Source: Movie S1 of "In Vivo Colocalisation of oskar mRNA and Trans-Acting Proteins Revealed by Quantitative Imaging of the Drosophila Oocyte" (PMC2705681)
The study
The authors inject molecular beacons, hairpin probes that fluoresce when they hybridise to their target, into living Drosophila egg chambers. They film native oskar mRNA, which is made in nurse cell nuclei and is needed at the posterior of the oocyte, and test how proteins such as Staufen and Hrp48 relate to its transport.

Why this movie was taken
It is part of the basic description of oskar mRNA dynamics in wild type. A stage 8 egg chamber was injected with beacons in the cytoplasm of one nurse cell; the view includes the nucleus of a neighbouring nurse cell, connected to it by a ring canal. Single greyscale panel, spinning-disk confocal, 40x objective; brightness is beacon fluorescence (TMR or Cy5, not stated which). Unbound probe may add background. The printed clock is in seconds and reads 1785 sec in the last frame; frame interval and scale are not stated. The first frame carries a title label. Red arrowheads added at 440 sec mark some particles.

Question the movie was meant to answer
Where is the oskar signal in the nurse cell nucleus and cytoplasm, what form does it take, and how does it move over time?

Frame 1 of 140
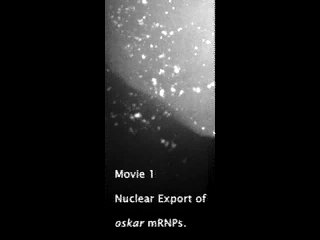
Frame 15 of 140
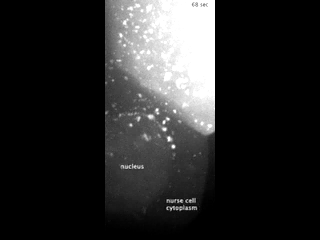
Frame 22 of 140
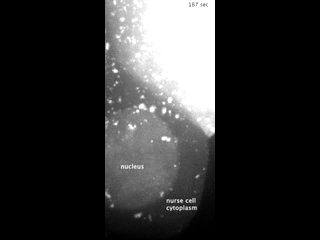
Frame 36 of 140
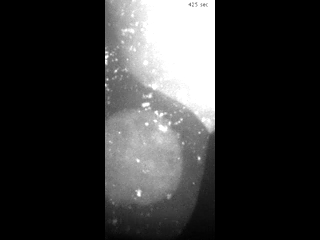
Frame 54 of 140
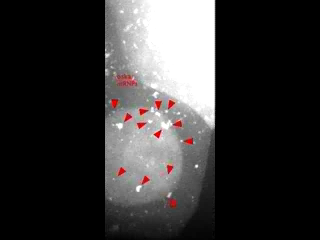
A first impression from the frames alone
The V-shaped cluster lights up later than rim particles, a possible clue to its compartment. Seen: at 17–85 s the V is dim while several rim and cytoplasmic particles are already bright. By 187–357 s it is among the brightest objects, and its form is kept while the nuclear haze rises. A fainter similar shape may already be present in frame 1. Inference: a target inside the nucleus would hybridise only as beacon enters, so a delay that matches the haze would support a truly intranuclear position, perhaps a transcription site, without needing depth. Alternatives: focus drift, growth of the cluster by added RNA, or haze adding to its brightness; display saturation prevents a full curve.

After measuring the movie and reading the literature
RNA cluster over nucleus brightens late; place unknown
One V-shaped oskar RNA signal over a nurse cell nucleus starts dimmer than two particles near the nuclear edge and catches up within about one and a half minutes, but this timing cannot show whether it lies inside the nucleus.

Not testable first: this flat movie has no depth, so it cannot show whether the V is inside the nucleus, and nuclear and cytoplasmic probe rise together, so timing cannot assign its compartment.

Oskar RNA is made in nurse cell nuclei; an injected beacon reveals it only after reaching it. The first reader proposed that a V-shaped body lights late because beacon must enter the nucleus.

What is seen: one V in one movie starts dim (27 units) when an upper rim particle is already at 127 and another near-edge particle at 59; it reaches 96 by 85 s. Two of three comparison particles thus led it, and one, on the lower rim, trailed it. The delay is shorter than stated. Half the plateau is passed by 17 s, and by 85-136 s the V ranks first or second of 30-36 spots. Later apparent brightening is rising haze and clipping.

What is untested is the cause. General probe arrival is my leading explanation, at about 50%. It is supported by the late lower-rim particle and by early spots dimming with distance from the injected cell. But evidence against a clean version must be stated. The V correlates with nuclear haze at 0.93 and cytoplasmic at 0.94, yet with plain time at 0.91, and its step-by-step changes barely follow haze (0.28 and 0.11). The correlation is only a common rise. A near-edge particle at similar distance was twice as bright initially. At 25-40 px, spots inside the outline were dimmer early than edge spots (25 against 42), though from seven and three repeated observations and a faint outline; at 15-25 px there was no difference. Nuclear entry, depth or RNA content may therefore contribute.

Flat position is ambiguous: one followed particle moved from the edge to well inside and back by 204 s. It resembles a particle marked as exported in Fig 1C. A fixed transcription site is unlikely, because the V jumped 10-12 px in single steps while the edge hardly moved, though rotation or refocus remain possible.

None of five other movies shows the V. Two show a related order, rim or cytoplasm before nucleus, only descriptively; one shows a dot at an oocyte nucleus before haze.

The source paper, the nearest work, already reports ring-canal entry, nuclear accumulation and binding there. Nuclear beacon sequestration is a recognised limitation. What remains is a short lag of one object, with cause and compartment unresolved.

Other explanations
A. V is intranuclear and its delay is set by nuclear entry: about 25%. For: always inside the outline f11-38; matched-distance result above; related order in 2 of 5 movies; the paper reports nuclear uptake then binding. Against: no nucleus-specific lag (1 of 1 lower rim particle was later still); cytoplasmic haze and plain time fit as well.
B. Transcription site: about 7%. Against: V moved about 10 px (f20-21) and 12.5 px (f24-25) in single 17 s steps while the right nuclear edge moved 1.5 px or less, then drifted toward the upper rim. Nuclear rotation or a focal-plane change is not excluded.
C. V is in cytoplasm over or under the nucleus (a location, compatible with any arrival cause): about 40%. For: 1 of 1 followed particle started within or near the edge, sat at it at 51-119 s, moved 11-17 px inside at 136-187 s and returned by 204 s. It may have entered the nucleus or crossed over it, so it shows only that flat position is ambiguous. V later merges with a rim patch (identity across the pause inferred).
D. Focus or depth change: about 25% as a main contributor; supported by the fuzzy-to-sharp change and 20-35% swings; no depth to test.
E. Growth by added RNA: about 10%; net signal plateaus by 85 s, but the early rise alone cannot exclude it.
F. Display haze and clipping: explains the apparent brightening after 170 s, not the early rise.

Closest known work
PMC2705681 (source, opened): nearest. It already says probe diffuses in by the ring canal, accumulates in the nucleus and binds oskar there. Left as new: only the measured early lag of 1 V against 2 brighter particles, whose cause is unresolved.
PMC5673673 (opened at passages): review; beacons are often sequestered in nuclei and may give false-positive signal there. Differs: not oskar or nurse cells.
PMC2585615 (opened at passages): oskar-MS2 imaging; its coat-protein reporter accumulates in nurse cell nuclei; no injected-probe timing.
PMC11567897 and PMC10202831 (opened at passages): oskar granules and transport; no comparable timing in those passages.
PMC5286366 (abstract only): kinesin loading on oskar mRNPs upon nuclear export; no such timing.

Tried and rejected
My first draft said V brightens in step with haze and called this supply kinetics at 70%; the change-by-change test and a plain-time null did not support that, so it is narrowed to 50% and the interpretation changed to cannot tell. Circle fits to the nucleus failed; image registration gave zero shifts, probably locked by labels, unused. Fixed-threshold integrated brightness undercounts late. Nuclear outline before about f15 is weak (edge slope -0.3 to -1.2), so early inside/edge classes are provisional. S2 values at f12-16 include a label; S9 tracking jumped objects after about f60. Lower rim particle identity before f16 is uncertain.

